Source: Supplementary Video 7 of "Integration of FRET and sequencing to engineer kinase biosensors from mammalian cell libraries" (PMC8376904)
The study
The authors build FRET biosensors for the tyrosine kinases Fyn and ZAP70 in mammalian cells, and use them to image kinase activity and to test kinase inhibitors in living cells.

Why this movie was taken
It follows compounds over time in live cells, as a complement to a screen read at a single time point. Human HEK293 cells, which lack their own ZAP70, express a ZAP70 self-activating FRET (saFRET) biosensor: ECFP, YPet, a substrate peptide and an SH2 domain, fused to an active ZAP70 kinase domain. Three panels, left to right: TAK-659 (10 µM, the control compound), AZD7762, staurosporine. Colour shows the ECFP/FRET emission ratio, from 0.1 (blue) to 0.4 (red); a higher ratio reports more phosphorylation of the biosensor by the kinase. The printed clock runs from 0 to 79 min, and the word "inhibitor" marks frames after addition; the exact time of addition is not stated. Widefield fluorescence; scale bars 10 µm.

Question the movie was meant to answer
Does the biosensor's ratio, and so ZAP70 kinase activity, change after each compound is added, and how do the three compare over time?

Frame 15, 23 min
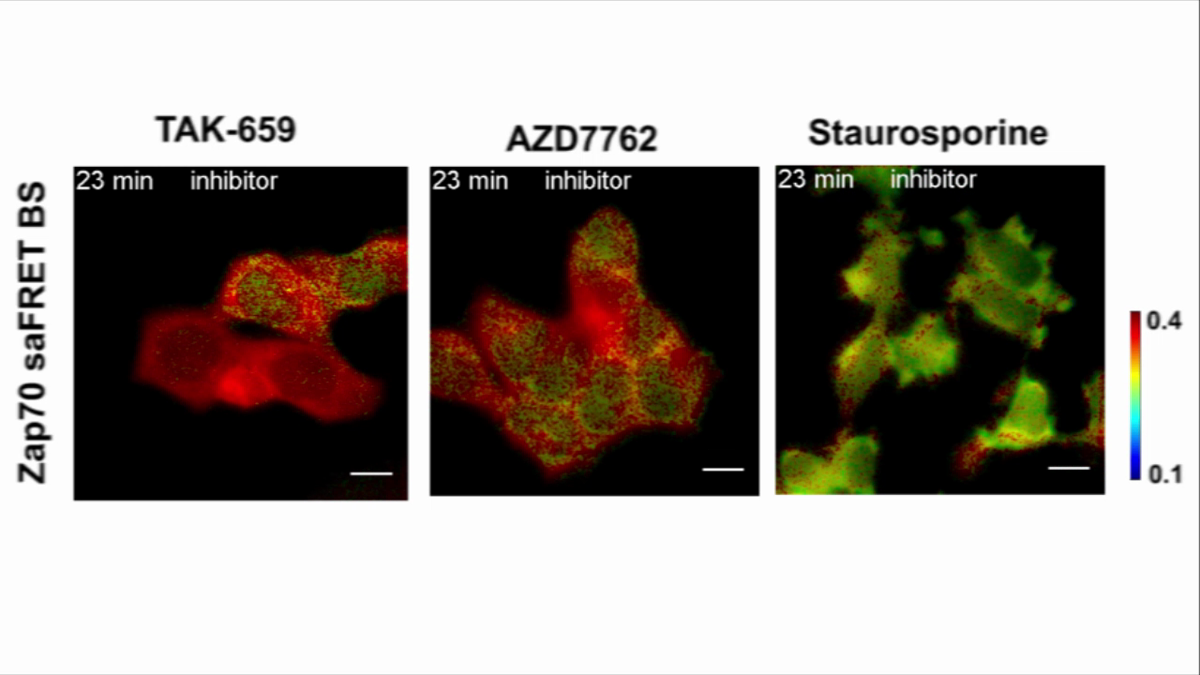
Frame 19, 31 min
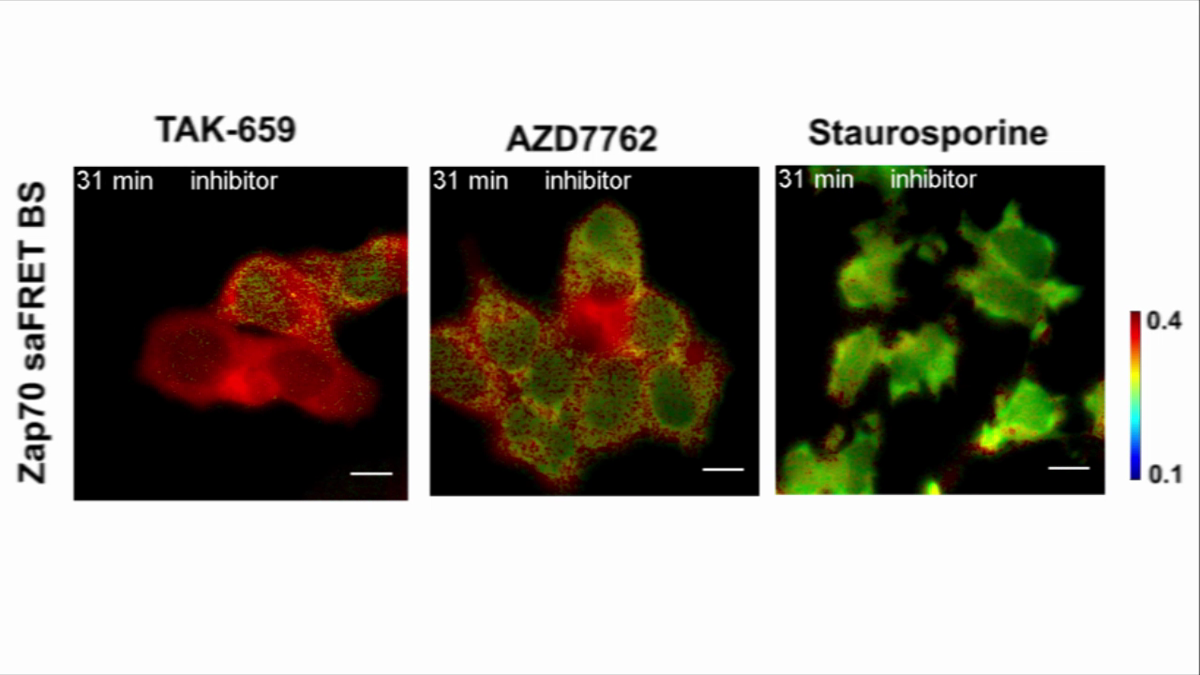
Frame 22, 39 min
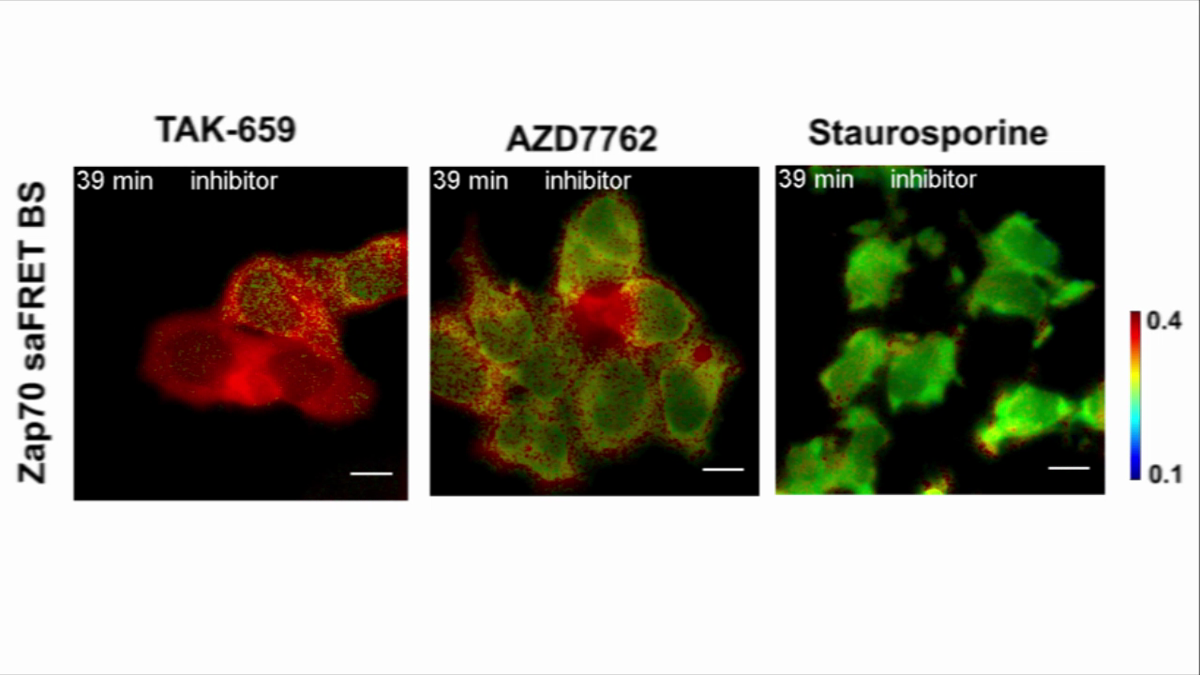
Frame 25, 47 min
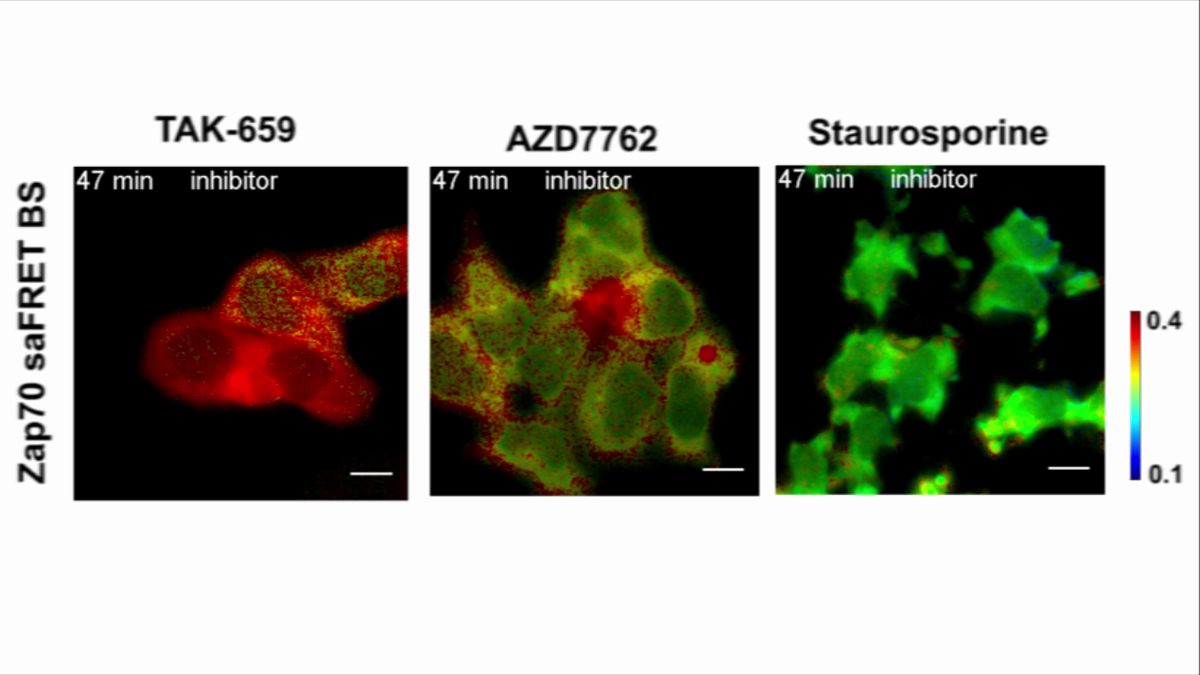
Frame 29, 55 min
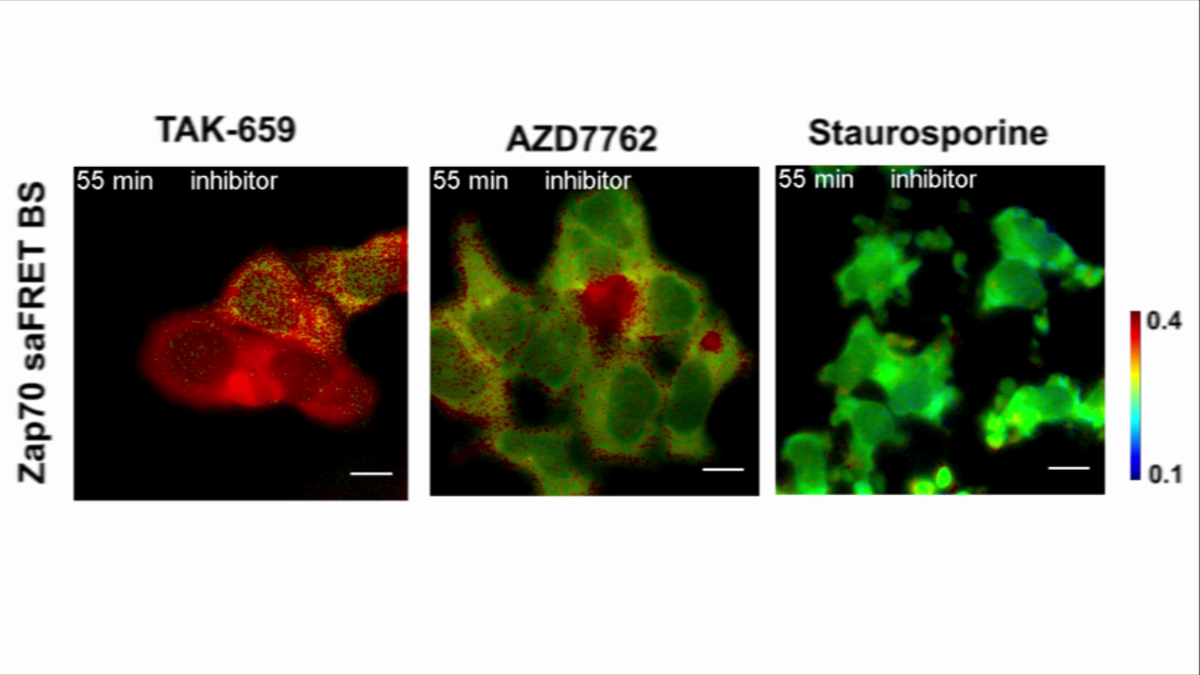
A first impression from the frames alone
The control inhibitor barely lowers this biosensor. Seen: the upper cells stay near 0.34 through 63 min, then dip to about 0.33 and 0.32 at 71-79 min, while the other two compounds act clearly. Known: TAK-659 inhibits ZAP-70 less strongly than SYK (87 versus 3.2 nM; PMC5352193), and another movie of this study shows it lowering a ZAP70 biosensor. Inference: high expression, a very active kinase domain, altered binding in this fusion, or failed delivery in this dish could explain the gap. A late dip without one in AZD7762 could be slow inhibition or dish-specific drift.

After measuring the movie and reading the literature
TAK-659 at 10 µM barely affects ZAP70 sensor
In living kidney-derived cells, 10 µM of the drug TAK-659 leaves a sensor of the immune kinase ZAP70 nearly unchanged while two other kinase inhibitors lower it, and the paper itself plots and explains this: the sensor responds to TAK-659 at 25 µM but not significantly at 12.5 µM or less.

ZAP70 is a tyrosine kinase of T cells. The sensor here carries its own active ZAP70 kinase domain, so an effective ZAP70 inhibitor should lower its colour ratio. The first reader noticed that TAK-659 barely does so, while AZD7762 and staurosporine do.

What could not be tested: this dish has no dose series, no second drug and no raw data, and only two of its cells lie within the colour scale.

The observation holds in those cells (2 of 2). Their mean ratio is 0.336 before drug (SD 0.007 over four images), 0.334-0.337 from 23 to 63 min, then 0.324 and 0.322 at 71 and 79 min. The method sees real falls: staurosporine 0.319 to 0.249, AZD7762 0.335 to 0.282. The lower TAK-659 cells are clipped at the top of the scale, although fewer of their pixels are clipped late.

The sensor design is not blind to TAK-659. In the two other movies opened, 4 of 4 active-kinase panels fall, and the one kinase-dead panel does not. The experiment behind Video 3 used 25 µM; Video 7 used 10 µM.

The source paper resolves the contrast. Its dose series (19-41 cells per dose) shows no significant change at 6.25 or 12.5 µM and a clear drop at 25 and 50 µM. The stable line falls about 25% at 25 µM. Fig. 6g plots 13 cells at 10 µM, at 1.0-1.03, and Fig. 6f shows this same field. The text calls TAK-659 relatively ineffective at 10 µM, which set the screening dose, and the legend names it a negative control. The movie shows the designed control. Failed delivery in this one dish cannot be excluded but is not needed.

The reader's interpretation is partly supported: weak inhibition is right, but the decisive factor, dose, was not named. Why micromolar drug is needed when the cited biochemical IC50 is 87 nM remains untested; cellular ATP and the tethered substrate are only inferences.

The late dip, about 4%, occurs in 2 of 2 upper cells as one step between 63 and 71 min. Against a drug effect: the ratio wanders by nearly as much before drug, and the 13-cell mean does not fall at 71-79 min. Against plain focus drift: image texture tracks the ratio (r = -0.95) but is confounded by colour speckle, and an independent edge measure shows no relation (r = 0.21). Its cause stays open; field-specific drift is favoured, slow weak inhibition possible. Overall: real, and already reported and explained by the authors.

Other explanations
1. Failed delivery in this dish (about 4%): would give the same trace and cannot be excluded for this dish alone; against, the non-response in separate end-point cells at 6.25 and 12.5 µM, n=28 and 19, and in the 13-cell curve. 2. Display saturation hides a fall (about 2% as the whole account): true for the lower cells; not for 2 of 2 upper cells. 3. Sensor unable to respond to TAK-659 (<1%): 4 of 4 active-kinase panels fall, as do Supp. Figs 6b, 10c, 11a. 4. Late dip is slow weak inhibition (about 25% for the dip only): for, 2 of 2 upper cells and fewer clipped pixels in the lower ones; against, a single step between 63 and 71 min, a size close to the pre-drug wander, and a 13-cell mean of about 1.02-1.03 at 71-79 min that drops only to about 1.0 at 87 min. 5. Focus change for the dip: texture tracks ratio (r = -0.95) but independent edges do not (r = 0.21); undecided, not favoured. 6. High expression or altered binding in the fusion: not an alternative to dose but a possible reason for the high dose needed; untested.

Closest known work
PMC8376904 (opened; the source) reports, plots and explains the same result; nothing of the main claim is left as new, only the untested small late dip in 2 cells. PMC5352193 (opened): cites TAK-659 IC50 of 87 nM for ZAP-70 versus 3.2 nM for SYK; 0.1 µM did not affect ZAP-70 phosphorylation or downstream signals in anti-CD3 Jurkat cells. Same: weak cellular effect through ZAP-70. Differs: full-length ZAP-70, T cells, 100-fold lower dose, blots. PMC8893275 (opened by keyword only): FRET biosensors in CAR-T cells; no TAK-659 test in the passages returned. Other hits were read only as titles and openings.

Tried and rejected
Ratio-based splitting of upper and lower cells: rejected because membership changed as lower cells left the ceiling; fixed regions used instead. Lower cells: rejected for quantification, clipped. Focus: first texture measure was taken as arguing against focus loss; rechecked, it tracks the ratio but is confounded by colour speckle, and an independent edge measure shows no relation, so I no longer use it either way. Whole-panel values for Videos 3 and 4 reuse the Video 7 colour table and are approximate; SREYYDM starts clipped and rebounds transiently (0.309 -> 0.325 -> 0.306), an artefact or refocus not pursued. Values from a compressed display movie carry no raw-intensity check of bleaching.

